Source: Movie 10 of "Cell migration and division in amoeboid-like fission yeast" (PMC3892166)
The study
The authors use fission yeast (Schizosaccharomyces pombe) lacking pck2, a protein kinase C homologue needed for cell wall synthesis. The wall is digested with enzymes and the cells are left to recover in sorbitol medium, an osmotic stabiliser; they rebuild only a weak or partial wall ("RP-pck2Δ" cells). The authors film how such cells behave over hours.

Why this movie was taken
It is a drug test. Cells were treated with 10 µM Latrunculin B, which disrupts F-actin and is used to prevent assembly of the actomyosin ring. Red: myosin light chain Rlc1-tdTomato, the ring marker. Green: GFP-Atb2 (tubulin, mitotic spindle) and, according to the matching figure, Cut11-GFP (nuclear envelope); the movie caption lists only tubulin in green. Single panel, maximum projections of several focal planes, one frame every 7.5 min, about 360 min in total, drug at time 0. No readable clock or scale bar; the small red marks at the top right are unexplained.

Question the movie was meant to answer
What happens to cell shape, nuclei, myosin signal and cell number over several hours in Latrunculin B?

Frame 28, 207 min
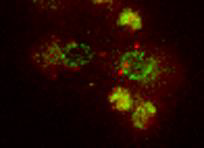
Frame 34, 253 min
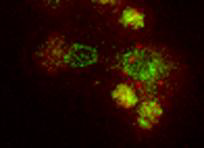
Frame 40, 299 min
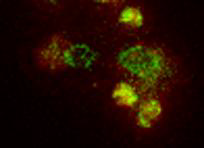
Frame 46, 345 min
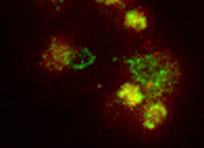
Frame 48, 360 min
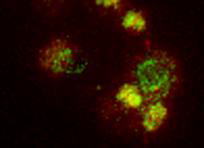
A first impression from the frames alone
A possible thread links the sister nuclei hours after spindle loss and then snaps. Seen: from 306 min the protrusion-side envelope has a corner pointing at its sister, and the broad-end envelope tapers toward it at 322 min. Isolated flecks lie on the line joining the nuclei, clearest just beyond the corner at 337-345 min. By 352-360 min the corner is gone, the nucleus is rounder and the nuclei are farther apart. Inference: a strand under tension, such as residual nuclear membrane, a microtubule bundle or a thin cytoplasmic neck, may have pulled the envelope to a point and recoiled on breaking. A nuclear membrane bridge lasting hours would be unexpected, because the tubulin bar vanished by 46 min. Both green markers share one channel, so the fleck's identity is unknown.

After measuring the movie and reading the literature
Sister nuclei move apart as yeast neck breaks
In one drug-treated, weak-walled yeast cell, the nucleus in the bulge points toward its sister for about 45 minutes, then both nuclei move apart within one 7.5-minute interval, around the time the two halves separate; a thread joining them was not seen.

What cannot be tested comes first: this is one cell and one event, sampled every 7.5 minutes, with envelope and tubulin in one colour and no membrane marker. Tension and recoil are therefore untested, and the one test for a continuous thread failed: apart from a spot, the line between the nuclei is empty in frames 45-46.

The cell divides by extrusion in Latrunculin B. A spindle crosses the neck at about 38 min, one nucleus enters the protrusion, and the compartments stay joined for hours (Fig. 5A). Late on, the protrusion-side nucleus becomes pointed. In 7 of 7 frames from 299 to 345 min its sharpest side lies at 180-210 degrees, toward the sister; this holds in 7 of 14 frames just before and 0 of 2 after. A weaker point existed in frames 16-25, so pointing is not unique to the end. A compact spot sits beyond the corner in two frames, greener than off-cell debris.

Then the nuclei part. The gap between facing envelopes is 18-29 px in frames 35-46, then 45-49 px; the edges move +9 and -7 px in one interval, with debris drift of 0.7 px or less. Among 32 steps, only this one shows both edges moving outward at all three thresholds. A single edge can jitter by 9 px, so the paired, lasting change is what counts.

The likeliest reading is the separation itself, which Fig. 5A marks by asterisks at 360 min, with a narrow neck at 275 min. Green signal in the neck also falls to background, though the box overlaps the retreating left nucleus; the red fall is matched by a control box and proves nothing. Fig. 5A also marks a second protrusion. Its red signal exceeds every earlier value only from frame 46, so it accompanies the parting; that it came first or pulled the neck apart is not established. The paper says rear retraction goes with protrusion, which could explain the right nucleus but less easily the left.

No other movie repeats this: 0 of 5. Movie 11 shows a nucleus squeezing through a neck, but no jump apart. A bridge surviving from mitosis is unlikely, since no line is seen and the sharp side wandered for over an hour.

New beyond the paper: a pointed nucleus and a dated, two-sided parting in one cell. The separation is already published; the thread is not supported. Separate colours, a membrane marker and faster imaging would decide.

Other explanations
1. New protrusion pulls cytoplasm and causes rear retraction, without tension between nuclei (about 0.25). For: Fig. 5A marks the protrusion at 360 min; paper says protrusion goes with rear retraction; the red signal there reaches 36.4, 41.3, 44.2 in frames 46-48. Against: the left nuclear edge, in the other cell, also withdraws. The start is uncertain: 30.0 and 31.6 in frames 42-43, a dip to 27.9 in frame 44, and an earlier transient of 34.1 in frame 27, so it exceeds all earlier values only from frame 46.
2. Nuclear-membrane or chromatin bridge left from mitosis that snaps (about 0.07). For: corner direction, fleck on the axis, two-sided movement, some pointing in frames 16-25. Against: no continuous line; 7 of 14 frames 26-39 have their sharpest side elsewhere; tubulin bar gone by frame 7.
3. Cytoplasmic microtubule bundle pushes or overlies the corner (about 0.15 as the identity of corner and fleck; compatible with the main explanation). For: Atb2 shares the channel. Against: no filament resolved. Cannot be separated.
4. Projection, tilt or compression (about 0.05-0.08). For: maximum projection, blocky video, dim left nucleus. Against: seven consecutive frames, drift <=0.7 px.

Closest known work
PMC3892166 (source, opened) is nearest: same cell, ring-independent separation at the neck, second protrusion, nuclei deformed in necks in another cell. Left as new: the pointed nucleus in frames 40-46, and both nuclei moving apart within one interval, dated to 345-352 min.
PMC1993828 (passages opened): envelope forms lemon shapes and tethers when microtubules elongate inside; similar shape, different cause, no cell separation.
PMC2953530 (passages opened): spindle-free nuclear fission that needs actin; here there was a spindle and actin was disrupted.
PMC8015250 (passages opened): microtubule-independent nuclear movement needing actin cables and ER-plasma membrane contact proteins; makes an ER link plausible, in walled cells.
PMC11239909, PMC12528419, PMC11148042: seen as search listings only, not opened; abstracts do not report this event.

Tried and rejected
Continuous thread: not found. Stage drift: rejected. Fleck as off-cell debris: disfavoured by colour. Whole-mask solidity and circularity: too noisy. Single-edge and centroid steps: not decisive. Red loss as evidence of neck emptying: dropped, control falls too. Protrusion clearly starting two or three frames before the jump: dropped, earlier values overlap. Upward direction alone as the corner control: replaced by twelve directions, because up-left also sharpened. In a check right-edge step sizes (+17 to +21) are inflated by the fleck entering the search window; a check values are used instead. Movie 11 as a repeat: dropped. First script failed.

